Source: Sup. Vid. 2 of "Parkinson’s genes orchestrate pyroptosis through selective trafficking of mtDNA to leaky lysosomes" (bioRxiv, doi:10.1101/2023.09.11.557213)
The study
The authors use adenovirus to express MAPL, a mitochondrial SUMO ligase, in cultured human cells, and ask how this kills cells and what happens to mitochondrial DNA (mtDNA) and to lysosomes.

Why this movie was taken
It is part of the live imaging of DNA and endolysosomes in MAPL-expressing cells (probably U2OS; the line is not stated for this movie). It is a single small cropped field from spinning-disk confocal imaging with a 100x objective. PicoGreen labels DNA, MitoTracker Deep Red labels mitochondria, and dextran or LysoTracker labels endolysosomes (which of the two is not stated). The colour key is not given; from the frames it is probably magenta for mitochondria, green for DNA and blue for endolysosomes, with overlapping signals giving mixed colours. The methods give one frame per 1.5 s for videos; there is no printed clock or scale bar. The match to this movie rests on the file label and order; a similar third video exists.

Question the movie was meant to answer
How do DNA spots, mitochondria and endolysosomes move and lie relative to one another over time in these cells?

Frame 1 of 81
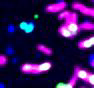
These cells keep their mitochondrial genomes in nucleoids, compact DNA-protein particles in the matrix that PicoGreen marks as spots inside MitoTracker-positive organelles. Normally two membranes confine that DNA, while endolysosomes travel nearby and degrade delivered cargo. MAPL, an outer-membrane SUMO ligase, promotes DRP1-dependent fission in other work (PMC12343876). The experiment asks whether its overexpression lets mtDNA leave mitochondria and reach endolysosomes.

Here the mitochondria are mostly short rods and rounded pieces, consistent with a fragmented network, though the crop is small and has no control. Many still hold DNA: one isolated rod carries a nucleoid near each end, and others contain large, bright spots that may be enlarged or clustered nucleoids. In the lower cluster, one large DNA mass extends well past the MitoTracker edge; it could protrude, or sit in a mitochondrion that the crop or focal plane cuts off. A few mitochondria show no distinct nucleoid.

Some DNA already lies elsewhere. A two-lobed endolysosomal body, well away from any mitochondrion, is filled with PicoGreen signal, while smaller endolysosomes around it lack it. A tiny DNA spot beside it carries neither organelle marker clearly, so it could be extramitochondrial mtDNA, or sit in an unlabelled vesicle. PicoGreen is not sequence-specific, so adenoviral or nuclear DNA remains possible. How the DNA got there is not visible yet.

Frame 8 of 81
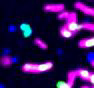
The extramitochondrial DNA spot appears to join the DNA-filled endolysosome. Within about 3 s, at the stated frame rate, it stretches and a DNA-rich rim appears on a shoulder of the body that had endolysosomal label but little PicoGreen; within a few more frames it can no longer be resolved from the body's DNA. This suggests that endolysosomes can gain DNA from small extramitochondrial particles, without touching a mitochondrion at that moment. The spot may have been carried in an unlabelled vesicle that docked or fused, or have been captured directly; docking without entry, or overlap in depth, would look the same.

A second tiny DNA spot, again without clear organelle marker, flashes beside the same body in frame 3 and is gone one frame later. More than one such particle therefore probably moves through this region, and following one particle from frame to frame is less certain than it looks. The endolysosome also turns and becomes more compact, perhaps through motor pulling or membrane remodelling.

The small DNA-free mitochondrion pivots and travels toward this endolysosome, but a gap remains. In the upper mitochondrial cluster, a faint DNA-positive extension reaches from one nucleoid along the adjoining mitochondrion, where MitoTracker looks nearly continuous. It could be mtDNA moving within a connected tubule; no release is visible. The lower cluster's DNA mass still extends past its MitoTracker.

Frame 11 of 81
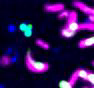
The isolated mitochondrion abruptly bends and sends one end toward the DNA-filled endolysosome. It stays nearly straight through frame 10, then within one frame (about 1.5 s) that end swings up and tapers to a thin tip. Its nucleoid is no longer compact: PicoGreen signal runs along the taper and seems to extend just past the MitoTracker, while the other nucleoid stays rounded. Such speed suggests motor pulling along a microtubule; in other cells, kinesin draws out thin tubules that often carry a nucleoid at the tip. DNA protruding through the membrane is possible too, though sequential channel capture could offset the two labels during fast motion. The tip has not reached the endolysosome.

A DNA-rich lobe with little endolysosomal label now stands out on the endolysosome's shoulder, where the DNA particle joined. If it is that particle, it had docked without fully mixing its contents, which weakens the earlier suggestion of uptake. The faint extension in the mitochondrial cluster was gone by frame 9, with no release seen.

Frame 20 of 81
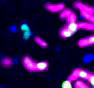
The isolated mitochondrion extends its thin tip once more, then pulls it back and keeps its DNA. The arm reaches farthest in frame 12, and there MitoTracker runs well ahead of PicoGreen, reversing the offset of the frame before. By frame 13 the taper has become a blunt arm filled with MitoTracker, and it then shortens slowly while staying bent. The nucleoid in that arm remains diffuse, whereas its partner stays compact. The reversal shows that the membrane encloses the stretch, so a brief motor pull followed by elastic recoil explains it better than DNA protruding. In other cells, kinesin-driven mitochondrial tubules likewise extend and retract rapidly (PMC7478960).

The small DNA-free mitochondrion moves up to the DNA-filled endolysosome and nearly touches it in frame 15, then draws back slightly, with no visible transfer.

The endolysosome's DNA-rich lobe persists through frame 18, then merges into the body's outline. Content mixing could explain this, but so could rotation. In frame 20 the body narrows and its lower lobe dims in both markers, suggesting movement or a shift in depth rather than DNA digestion. Meanwhile, a large endolysosome without detectable DNA travels in among the mitochondria, so DNA loading remains selective.

In the lower cluster, the large DNA mass comes to lie almost wholly within MitoTracker by frame 14, as expected if its mitochondrion moved into view rather than if the DNA had escaped.

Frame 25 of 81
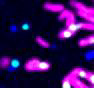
The DNA-filled endolysosome divides its cargo between two bodies. By frame 21 a narrow, PicoGreen-positive neck joins its lobes; one frame later the neck is gone and one lobe is racing away, while the other stays beside its DNA-free neighbour. Both carry DNA and endolysosomal label afterwards, so DNA-loaded compartments can multiply and spread without new release from mitochondria. Motor pulling on a constricted tubule probably drove this, though two docked, never-fused endolysosomes could part the same way. The narrowing at frame 20, which I read as possible depth change, was more likely the start of this separation.

The label offset in frame 22 fits sequential capture during fast transport, not DNA escaping: the markers realign as the body slows, rounds up and parks beside a dim mitochondrion by frames 24–25, with no visible transfer.

The isolated mitochondrion's bent arm retracts into a broad, rounded end, further supporting recoil. In the cluster, a pale extension again reaches from a nucleoid toward the neighbouring mitochondrion.

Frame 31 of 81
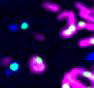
The upper cluster appears to split a nucleoid and send part of it along the mitochondrion. The "extension" described in the last step stretches, detaches as a separate spot in frame 26, rejoins its parent in frame 28 and is clearly apart by frame 31. No spot lay there in the frames before the stretch, and the new spot brightens, so DNA seems to be partitioned rather than merely uncovered by two tips touching. MitoTracker stays continuous across the junction, consistent with movement inside one connected or freshly fused tubule, although a gap below the resolution would be missed. In HeLa cells, nucleoids of one mitochondrion attach and detach several times in 2 min without fission or fusion (PMC5595809). The parent and its older neighbour also draw together.

The isolated mitochondrion collapses from a short rod into a rounded body within about 9 s, completing the arm's retraction. Its projected area does not grow, which argues against swelling and favours lost tension or tethering, or rotation out of plane. Its compact nucleoid swings from the end to the upper rim, mostly between frames 27 and 30. In frame 31 PicoGreen exceeds MitoTracker at that rim, but MitoTracker dips across the whole field every fourth frame and frame 31 is one of those dips, so herniation is poorly supported.

Both DNA-loaded endolysosomes keep their PicoGreen signal. The small DNA-free mitochondrion dims but partly recovers in frames 29–30, favouring depth change over depolarization.

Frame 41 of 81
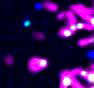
The two DNA-loaded endolysosomes now behave differently. The one beside the dim mitochondrion stays bright through frame 36, about 20 s after it arrived, then moves off abruptly: in frame 37 it is well away and nearing the crop's edge, still carrying both markers, and it then leaves the field. Transport, not DNA digestion, removes it. The mitochondrion it leaves behind shows no DNA, so this long contact gave no visible transfer.

A DNA-free endolysosome touches the other loaded body from frame 33, shifts around it by frame 39 and separates. What is probably the same endolysosome then sits against a mitochondrial tip, still without PicoGreen. This resembles docking without content mixing.

The rounded mitochondrion keeps its nucleoid at the rim, then becomes teardrop-shaped with the DNA in its narrow end, perhaps under renewed pulling. PicoGreen excess at that rim comes and goes, partly with the field-wide four-frame rhythm, so herniation gains no support.

In the upper cluster, three nucleoids stand in a row by frames 40–41. The middle one, from which the new spot split, is now smaller than it was before the split, consistent with its DNA having been shared out. It then lies closer to its daughter, with MitoTracker still continuous between them. Another DNA body enters at the crop's edge beside this mitochondrion from frame 39.

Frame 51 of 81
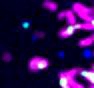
Nucleoids now move within mitochondria and change partners, but none visibly detaches. In the upper cluster the middle nucleoid pairs with its daughter in frames 42–45, then swings to the older nucleoid and forms one elongated signal with it from frame 47, while the daughter stays as a small, dimmer spot. MitoTracker remains continuous throughout, so sliding and clustering inside one tubule fit better than repeated fusion; such attachment and detachment is common in HeLa mitochondria (PMC5595809).

The rounded mitochondrion's nucleoid holds near one end until frame 46, then shifts to the upper rim by frame 48 and the lower rim by frame 51. It stays within the MitoTracker outline, so the nucleoid is mobile or the organelle is rolling.

In the lower cluster, PicoGreen again exceeds MitoTracker at the outer margin in frame 48 and weakly afterwards. The same margin showed a larger excess in the first ten frames and then lost it without releasing DNA, so this is not a new protrusion; frame 48 also falls at a field-wide dip in MitoTracker.

A small endolysosome meets the rounded mitochondrion's DNA-bearing end in frame 43, leaves by frame 44 and, if the same one, then parks without detectable DNA. The loaded endolysosome keeps most of its PicoGreen. Its flicker is partly shared by the whole field, so it says nothing about clearance of the DNA.

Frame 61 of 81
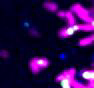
A DNA-rich mitochondrion in the lower cluster parts from its neighbour. A MitoTracker-positive bridge arches between them through frame 58, halves in frame 59 and is essentially gone by frame 60, after which the DNA-bearing end is blunt and rounded. This fits fission, plausibly through the DRP1 pathway MAPL promotes, though touching tips could separate the same way. Before the break, a small nucleoid at this end often looks MitoTracker-poor, most clearly in frame 52, and overlaps endolysosomal label in frames 51 and 56. That label persists in the gap, but the DNA tip rejoins the rounded end, so no transfer is visible. In other cells, lysosome contacts can mark fission sites (PMC6176412).

In the upper cluster, the middle and older nucleoids resolve in frame 53, then stay merged as one large spot from frame 55. The small daughter beside it blends in and separates again, all within continuous MitoTracker. PicoGreen excess at the lower cluster's outer margin comes and goes largely with the four-frame rhythm. The isolated mitochondrion's nucleoid swings back to the upper rim while staying inside, and the organelle then bends.

The loaded endolysosome dims, and its PicoGreen falls more than its endolysosomal label. Depth shift alone does not predict that. Fading of the dye is likely, because nucleoids still inside mitochondria also lose PicoGreen signal; DNA breakdown or altered dye binding inside the endolysosome cannot be excluded.

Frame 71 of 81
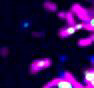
The mitochondrion in the lower cluster opens from a compact wedge into two diverging arms, and an endolysosome settles in the fork. The arms spread by frame 66; endolysosomal label appears between them in frames 67–68 and remains through frame 71, without clear PicoGreen. The large nucleoid resolves into two spots in frames 62–64, as it had briefly in frames 53–55, then looks like one elongated, later broader signal below the thin arm. Motor pulling or tethering probably reshapes the organelle, and the endolysosome may be docked there or pressing in. The DNA partly lacks MitoTracker and could be protruding, but it may instead occupy another mitochondrion at a different depth.

The isolated mitochondrion extends to touch or nearly touch a DNA-free endolysosome in frame 66, then withdraws within about 3 s. Its nucleoid stays inside but grows dimmer, in line with general PicoGreen fading. This brief contact yields no visible transfer.

The upper cluster's large nucleoid and its small neighbour merge in frame 69 and are apart again by frame 70, with MitoTracker mostly continuous between them. That is as quick as nucleoid attachment and detachment inside one mitochondrion.

The loaded endolysosome brightens and dims with the field-wide rhythm and recovers only part of its PicoGreen, while more of its endolysosomal label remains. Neither depth change nor digestion can be singled out, because the dye is fading elsewhere too.

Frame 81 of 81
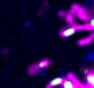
The lower cluster's large nucleoid separates into two DNA-rich bodies by frame 74. One moves up to the thin arm's outer margin by frames 77–78, where PicoGreen briefly exceeds MitoTracker, then stretches along the arm by frame 81. Nucleoids moving apart inside a reshaping mitochondrion explain this best; the realigned labels argue against release.

Beside the neighbouring DNA-rich mitochondrion, a small DNA spot resolves from frame 76, nearly fades in frame 78 and returns, staying at the edge in a faint MitoTracker haze. Its blinking follows the field-wide rhythm. It could be DNA budding out, but a small nucleoid in a thin or out-of-focus protrusion would look the same. At the crop's edge by the upper cluster, a larger DNA body now shows strong PicoGreen with weak MitoTracker. It is a second candidate for DNA outside a mitochondrion, though the crop cuts it off.

A DNA-free endolysosome nears the isolated mitochondrion's tip; by frame 80 one, possibly the same, lies against its flank. The nucleoid stays inside but is barely detectable in some frames.

In the upper cluster, the small nucleoid is separate in frames 75–76, then joins the large one, and by frames 79–81 one elongated mass sits in that end, within continuous MitoTracker. The loaded endolysosome's PicoGreen reaches background in frames 77–78 while endolysosomal label is still faintly visible. Because nucleoids fade as well, this does not prove digestion.

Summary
MAPL-expressing cells keep most visible DNA as nucleoids inside short mitochondria. Some DNA lies in an endolysosome from the start, so its entry into that compartment preceded the movie. Assuming 1.5 s per frame, the movie covers 120 s.

By 6 s, a DNA particle outside mitochondria appears to reach the loaded endolysosome. A DNA-rich lobe later stands out where it joined, so docking is surer than uptake. At about 30 s this body parts into two DNA-loaded bodies. One is carried out of the field at about 55 s. The other loses more PicoGreen than endolysosomal label by the end; general dye fading probably contributes, because nucleoids inside mitochondria fade too, so digestion is unproven.

At 15–17 s the isolated mitochondrion draws out a thin tip, then recoils and rounds up by 45 s without gaining area, probably because motor pulling eased. At 35–45 s a nucleoid in the upper cluster splits, and the pieces then part, pair and finally pool within continuous MitoTracker. In the lower cluster, a MitoTracker bridge disappears at 86–89 s, consistent with fission, and its nucleoids later move apart. No DNA visibly leaves a mitochondrion, and most endolysosomes remain DNA-free.

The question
The movie answers this partly. Most DNA spots move with and inside mitochondria, while a few occupy endolysosomes, with no mitochondrion attached (frames 1–20). One free particle meets a loaded endolysosome (frames 1–5), a second flashes nearby (frame 3), and that body then divides (frames 20–22). Endolysosomes approach or touch mitochondria repeatedly, mostly briefly but once for about 20 s (frames 23–36), without visible DNA transfer. A small spot beside a lower-cluster mitochondrion (frames 76–81) and a MitoTracker-poor DNA body at the crop's edge (frames 71–81) are candidates for DNA outside mitochondria; a thin or out-of-focus mitochondrion fits both. Momentary PicoGreen excess at mitochondrial rims is weak evidence of release, because brightness cycles every four frames across the field. The movie does not show the route from mitochondria to endolysosomes, prove that the DNA is mitochondrial, or link these events to MAPL, because there is no control.

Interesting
1. The DNA-loaded endolysosome splits, and in most frames from 24 to 31 one product looks richer in DNA relative to endolysosomal label. Division could spread DNA cargo and sort it unequally. I am fairly sure of the parting, less of true fission or unequal sorting, since the display is saturated and a DNA-free endolysosome overlaps the other product. Volumetric imaging with a LAMP1 membrane marker and separate channel intensities would test both.

2. In the upper cluster, one nucleoid shrinks as a new DNA spot grows along the adjoining tubule (frames 24–41), and the nucleoids later end as one mass (frames 79–81). Nucleoids in HeLa cells attach and detach on this time scale without fission or fusion (PMC5595809), so this may be ordinary behaviour rather than a MAPL effect. Confidence is good for the movement, moderate for true splitting. TFAM imaging in three dimensions, with and without MAPL, would help.

3. Endolysosomal label lies at the DNA-bearing end near the mitochondrial break (frames 51–61). Contact may mark fission and influence nucleoid partitioning. Confidence is moderate for proximity, low for cause. DRP1 imaging, DRP1 loss and perturbing RAB7-dependent contacts would test it.

